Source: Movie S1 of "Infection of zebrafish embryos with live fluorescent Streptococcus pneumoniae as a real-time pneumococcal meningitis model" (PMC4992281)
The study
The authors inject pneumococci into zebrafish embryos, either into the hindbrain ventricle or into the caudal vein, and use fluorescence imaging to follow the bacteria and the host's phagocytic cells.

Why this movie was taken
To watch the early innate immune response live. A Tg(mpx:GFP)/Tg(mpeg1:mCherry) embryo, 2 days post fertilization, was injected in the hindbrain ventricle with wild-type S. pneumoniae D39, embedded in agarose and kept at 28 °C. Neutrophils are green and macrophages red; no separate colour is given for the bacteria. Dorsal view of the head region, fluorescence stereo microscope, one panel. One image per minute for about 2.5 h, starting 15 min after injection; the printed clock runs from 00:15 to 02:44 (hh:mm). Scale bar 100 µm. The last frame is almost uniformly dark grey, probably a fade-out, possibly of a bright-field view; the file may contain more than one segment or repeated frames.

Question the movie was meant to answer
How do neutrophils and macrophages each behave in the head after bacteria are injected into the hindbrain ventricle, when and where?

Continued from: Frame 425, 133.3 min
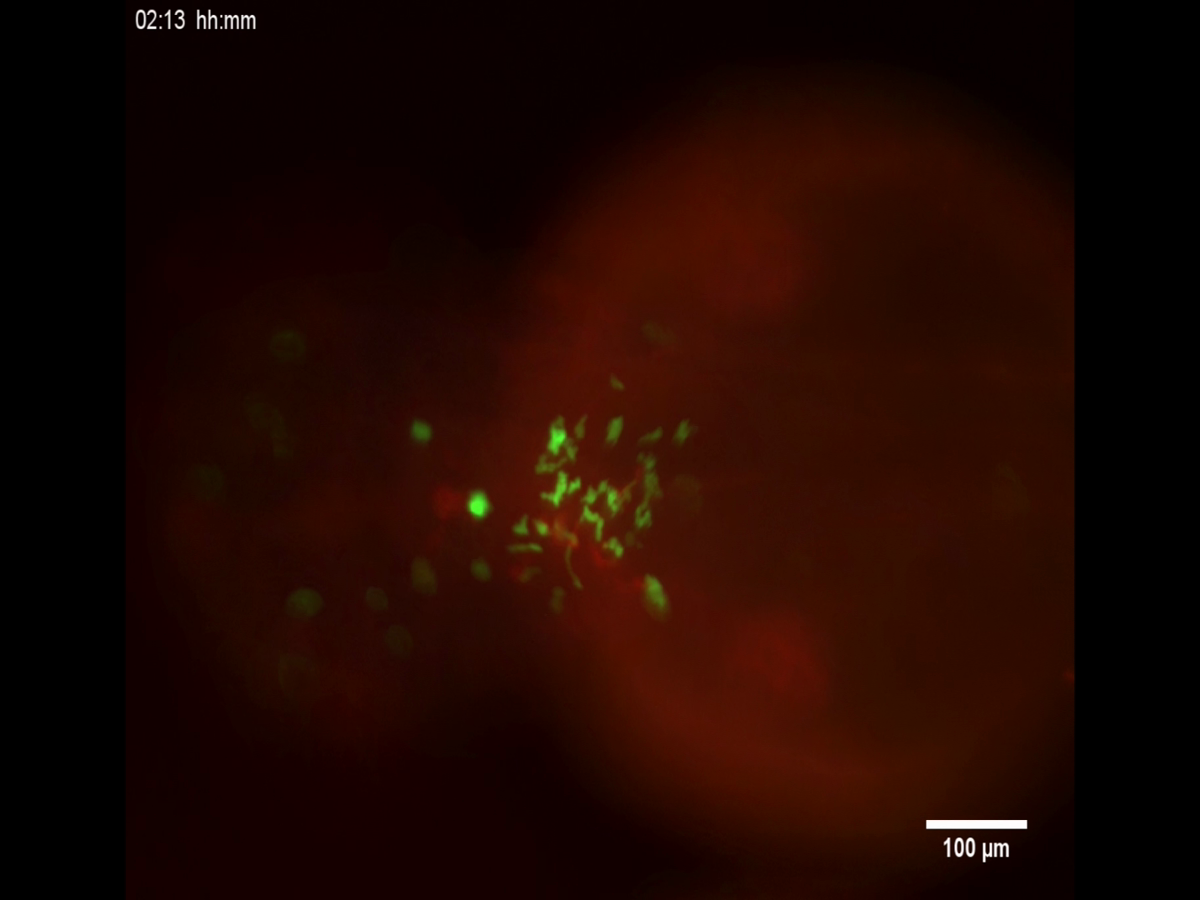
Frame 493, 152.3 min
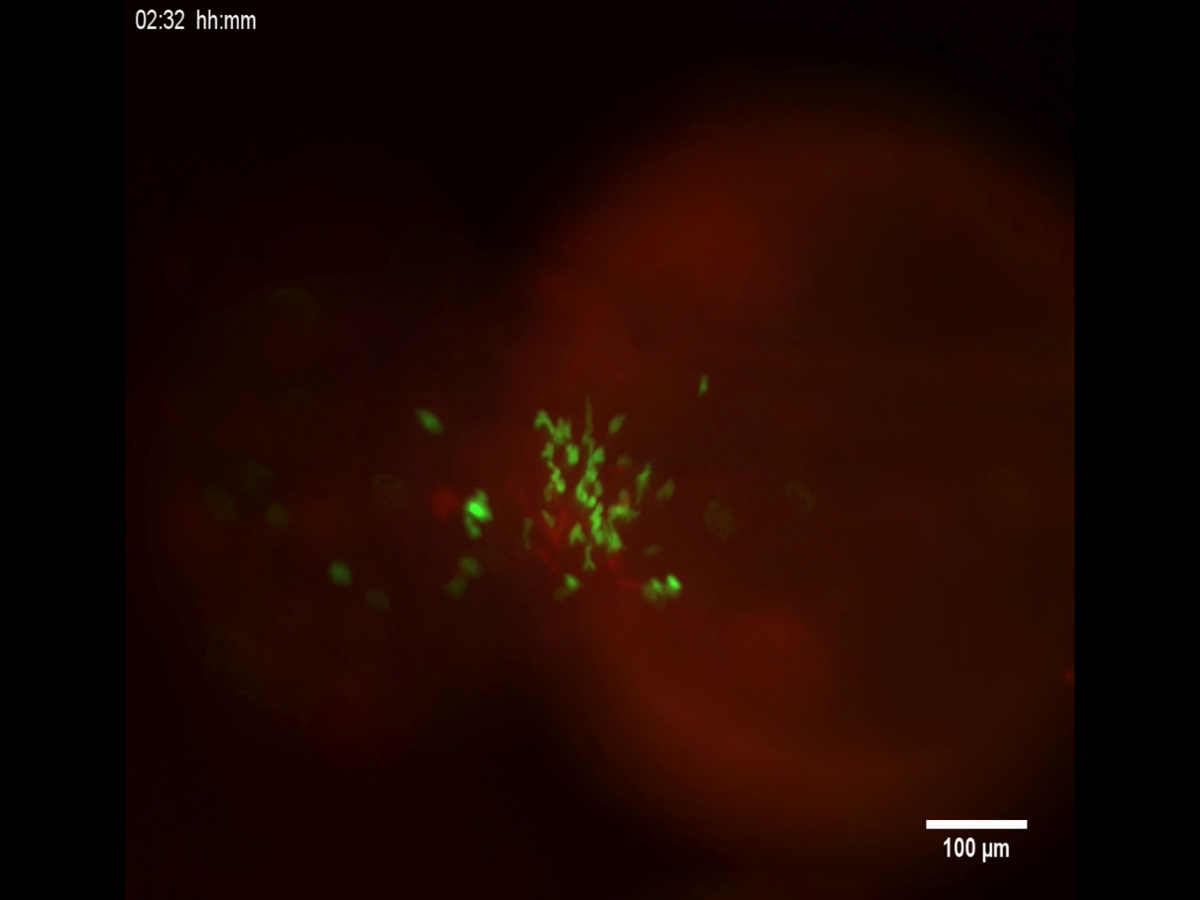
The neutrophil response has become sustained occupancy with constant rearrangement. Neutrophil signal over the region stays about level, as it has since roughly 114 min, although overlapping cells could hide late growth. Slender neutrophils are spread across the presumed ventricle through about 143 min, then many line up by 149 to 152 min as a central, branching chain. They may be following one another or a common surface, perhaps with leukotriene relay, though stacking in depth could exaggerate the chain.

Individual cells still arrive from one flank: one neutrophil crawls inward about 70 µm between 136 and 149 min (5 to 6 µm/min) to the edge of the crowd, while a second moves toward the midline but also tailward. On the other flank, a broad neutrophil signal resolves into two cells by about 142 min that linger outside the crowd with macrophage signal overlapping them.

The row of macrophages along the crowd's side draws together by about 142 min into a compact, branched group at its front, some processes stretched thin. In zebrafish infected with another encapsulated streptococcus, neutrophil-derived leukotriene B4 promotes macrophage aggregation [PMC5489177]; whether that acts here is unknown. The anchored front signal is lobed around 143 min and again at 152 min as neighbours touch it, favouring a small, changing cluster, and the macrophage beside it barely moves. The dual-signal process seen at 133 min does not persist, favouring overlap; bacterial uptake or clearance remains unseen.

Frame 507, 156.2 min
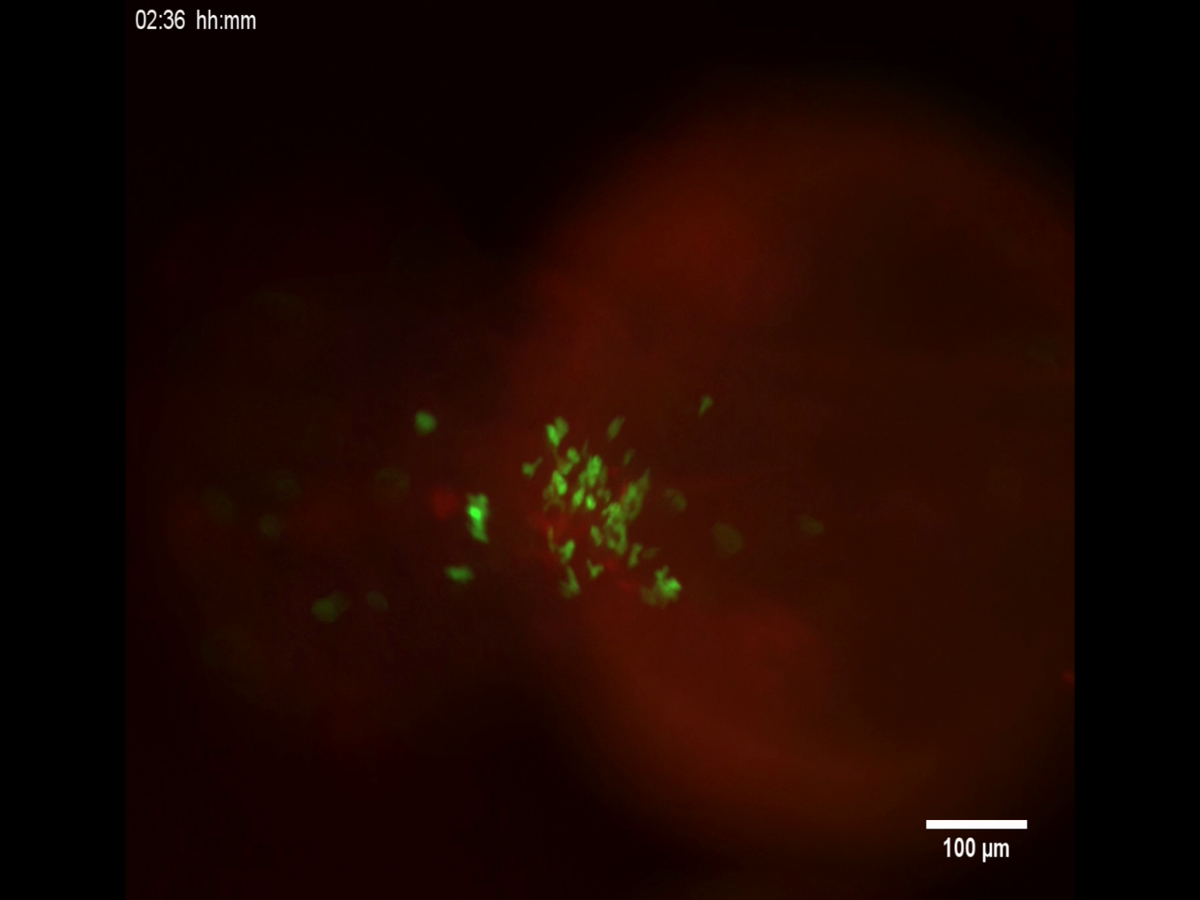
The neutrophil crowd keeps its place in the presumed ventricle while its internal order turns over within minutes, so the central chain was another transient arrangement. Between about 154 and 156 min, its branches give way to shorter, plumper cells in loose clumps. The cells probably shorten and turn as local cues shift, though stacking in depth could hide some contacts.

Recruitment continues slowly: the lone flank neutrophil crawls about 20 µm toward the midline, roughly 5 µm/min, alternately stretching and shortening. On the other flank, the two lingering neutrophils draw together into one irregular group, which may be a small aggregate or overlap. Farther headward, another neutrophil moves some 35 µm sideways without approaching the crowd, so attraction is still not universal.

The anchored front signal elongates without leaving, again suggesting touching cells, while its neighbouring macrophage stays put. Macrophages at the crowd's front and side remain, with a thin strand still reaching toward the flank pair, consistent with local retention.

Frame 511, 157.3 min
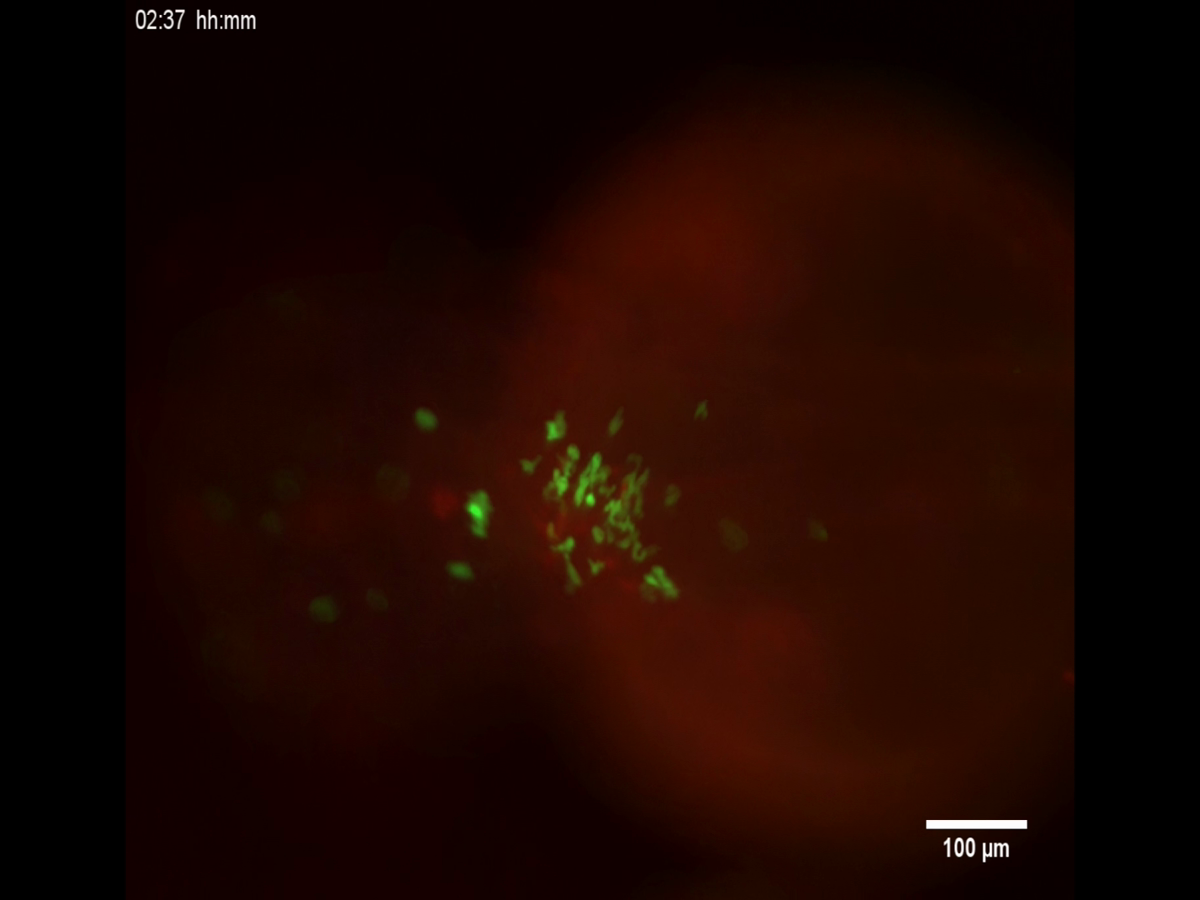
The neutrophils in the presumed ventricle stay as a crowd but keep remodelling within a single minute, consistent with active crawling in place rather than dispersal. Several of the plumper cells stretch again into slender, hooked or forked shapes, especially along the crowd's rear side, while its overall outline barely changes. They are probably extending and retracting actin-driven fronts against neighbours or local surfaces, with no single cue dominating.

The irregular flank group now shows two elongated bodies meeting at one end, which favours two closely apposed neutrophils over one enlarged cell, though overlap remains possible. The lone neutrophil on the opposite flank advances roughly 8 µm toward the midline, so slow recruitment continues.

The anchored front signal and its neighbouring macrophage stay put, and macrophages at the crowd's front and side change little. Signal overlap there still does not show uptake.

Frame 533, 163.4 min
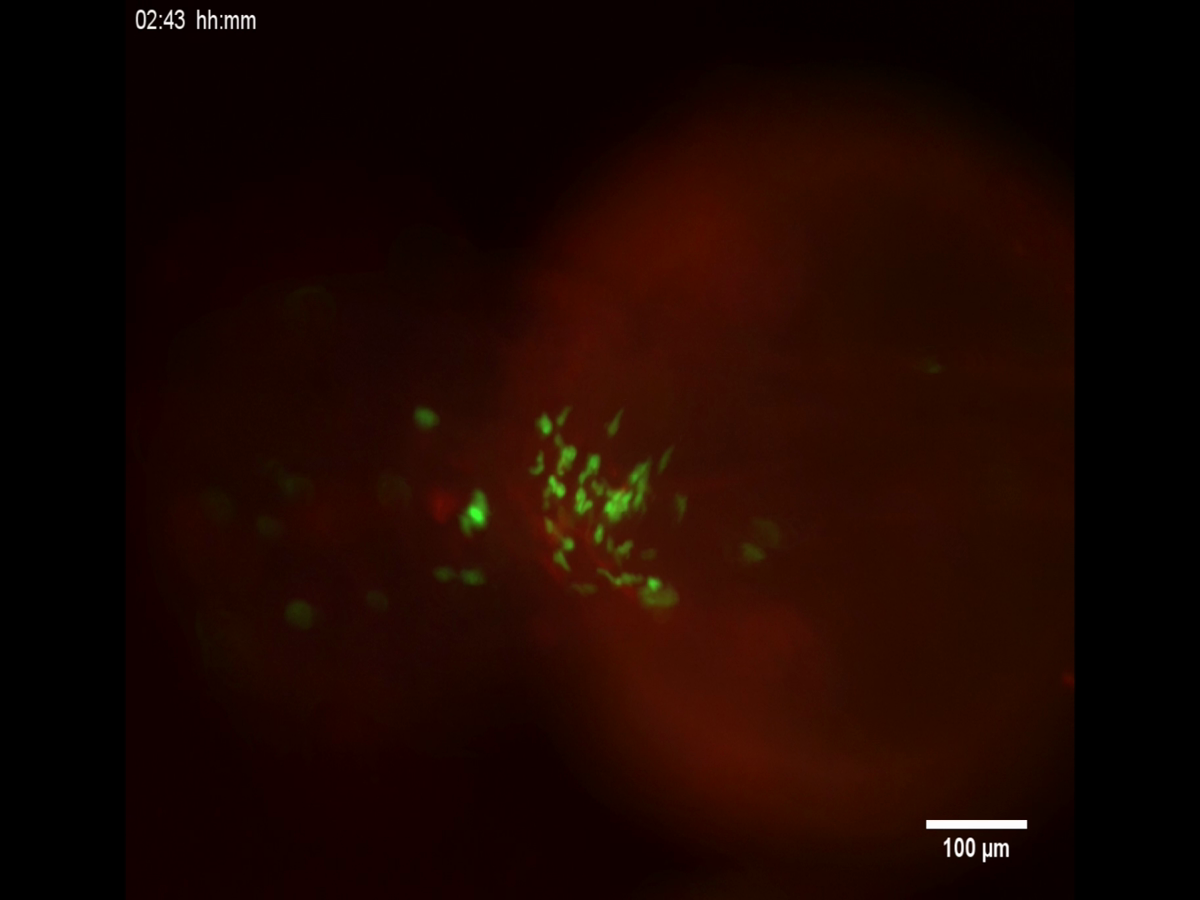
Neutrophils are still being recruited at the end of the recording, and faster than my "slow recruitment" suggested. The lone flank neutrophil crawls about 60 µm toward the crowd, roughly 10 µm/min, and reaches its rear edge as a thin spindle. Farther tailward, one blurred neutrophil advances headward about 50 µm until it nears another, and a second, faint one follows from farther back at similar or greater speed. This fits continued attraction from the presumed ventricle, though one neutrophil at the front drifts away from it.

Within the crowd, neutrophils loosen at the front while several gather into a dense clump toward the rear, around a speck of macrophage signal. On the other flank, slender neutrophils line up between the crowd and the lingering group, which now shows a small bright body over a broad, dimmer one, supporting separate cells at different depths. Beside the anchored signal, one stretched neutrophil outline resolves into two bodies, probably cells that had overlapped.

Macrophages largely hold position, and uptake remains unseen.

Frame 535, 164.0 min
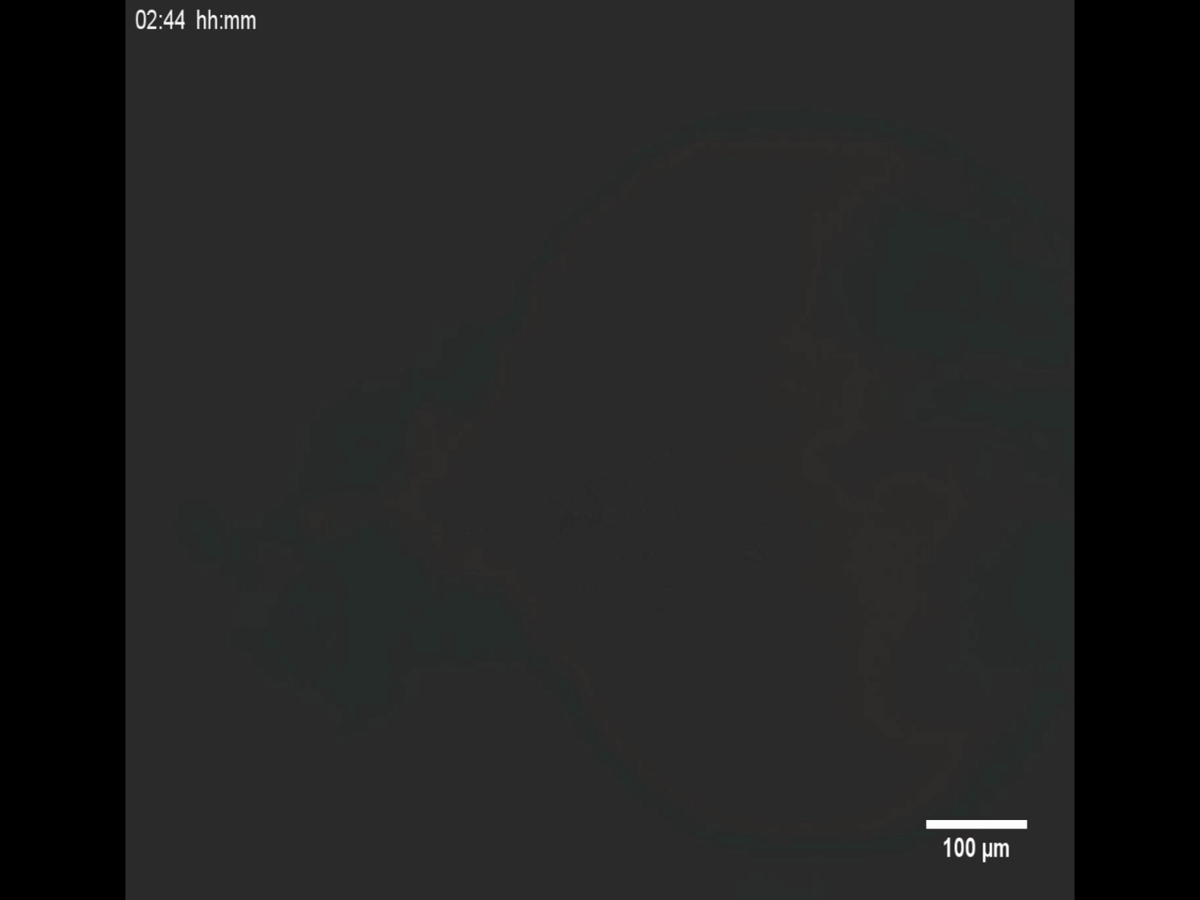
This last frame gives no new evidence about the phagocytes: neutrophil and macrophage signals vanish together in a single step across the whole head, leaving a uniform blank image. That points to the end of the recording rather than death, reporter loss or departure. The faint contours left behind follow the earlier fluorescence and are not a usable bright-field view, so the crowd's place in the hindbrain ventricle remains inferred.

The last informative state is therefore the one at 163 min, with neutrophils massed at the presumed infection site and a few still arriving. Over about 2.5 h, neutrophils arrived from several directions, then repeatedly clustered and loosened, probably following shifting bacterial, damage or neutrophil-derived cues. Macrophages were fewer; several travelled in, one as late as 107 to 117 min, and then stayed with the crowd, stretching and compacting, and drew together at its front. The movie shows no resolution of the response, and with bacteria unidentified, it cannot tell which cells engulfed or cleared them.

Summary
A two-day-old zebrafish embryo relies on innate phagocytes against pneumococci, and here neutrophils progressively occupy the presumed hindbrain ventricle while fewer macrophages work among and beside them. At 15 min both cell types are scattered. By 25–38 min neutrophils crawl at about 8–17 µm/min and gather at the front of the region. From 57 to 95 min they line its borders. The share of neutrophil signal lying within 100 µm of the later crowd's centre climbs from about a fifth at 25–38 min to about two thirds by 114 min, then levels off. Macrophages come in too: one travels about 100 µm by 57 min, others converge by 95 min, and another crawls in from the front flank at 107–117 min. At 114 min neutrophils form a knot, a ring and smaller groups, which loosen by 133 min; a central chain at 152 min breaks into clumps by 156 min. The crowd persists and a few cells still arrive at 163 min. Bacterial products, needle damage and neutrophil-derived signals such as leukotriene B4 probably guide them. The 164 min frame is blank and carries no phagocyte information.

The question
The movie answers the question partly. Neutrophils behave clearly: scattered at 15 min, more numerous around the presumed ventricle by 57 min, clustered across it at 114 min and massed there at 156 min, with continual rearrangement. Macrophages are fewer; single cells wait, make one fast run in, then stay, stretching and compacting, and by about 142 min draw together at the crowd's front: compare 57, 107, 117 and 142 min. Their later behaviour is less certain because the mCherry signal dims overall, probably partly through bleaching, so weak cells may be missed. The ventricle is inferred, and the final crowd's centre lies some 50 µm tailward of the early glow's. Depth is projected and bacteria are unidentified, so phagocytosis and clearance cannot be judged. Without a mock injection, infection cannot be separated from needle damage.

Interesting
First, neutrophil clusters form and break within minutes while the crowd persists, as in the transient swarms described at some zebrafish wounds [PMC8298094]. Local attractants may be exhausted, or stop signals may end each swarm. I am confident of the rearrangement, not of its cause. Fast confocal stacks with labelled bacteria and leukotriene B4 receptor blockade, with mock-injected controls, could test this.

Second, a bright neutrophil signal stays beside a nearly stationary macrophage from 15 min to the end, and neutrophils join it from 22 min. In zebrafish wounds, swarms grow around a pioneer neutrophil that stops and rounds up [PMC8298094]; yet here the main crowd forms elsewhere, behind this signal. It may mark bacteria, damage or a macrophage-derived retention cue. I am fairly sure the signal persists, less sure that the same cells do or that they touch. Photoconverting single cells and ablating the macrophage would help.

Third, macrophages switch from waiting to running: one stays put until about 47 min, then becomes a moving spindle, and a second does the same at about 107 min, both at neutrophil-like speed. Neutrophils may trigger this, since in zebrafish infected with encapsulated Streptococcus iniae their leukotriene B4 promotes macrophage aggregation [PMC5489177]. I am fairly confident of both runs, moderately of single-cell identity, and not of the cause. Photoconversion would confirm identity; neutrophil depletion would test the trigger.

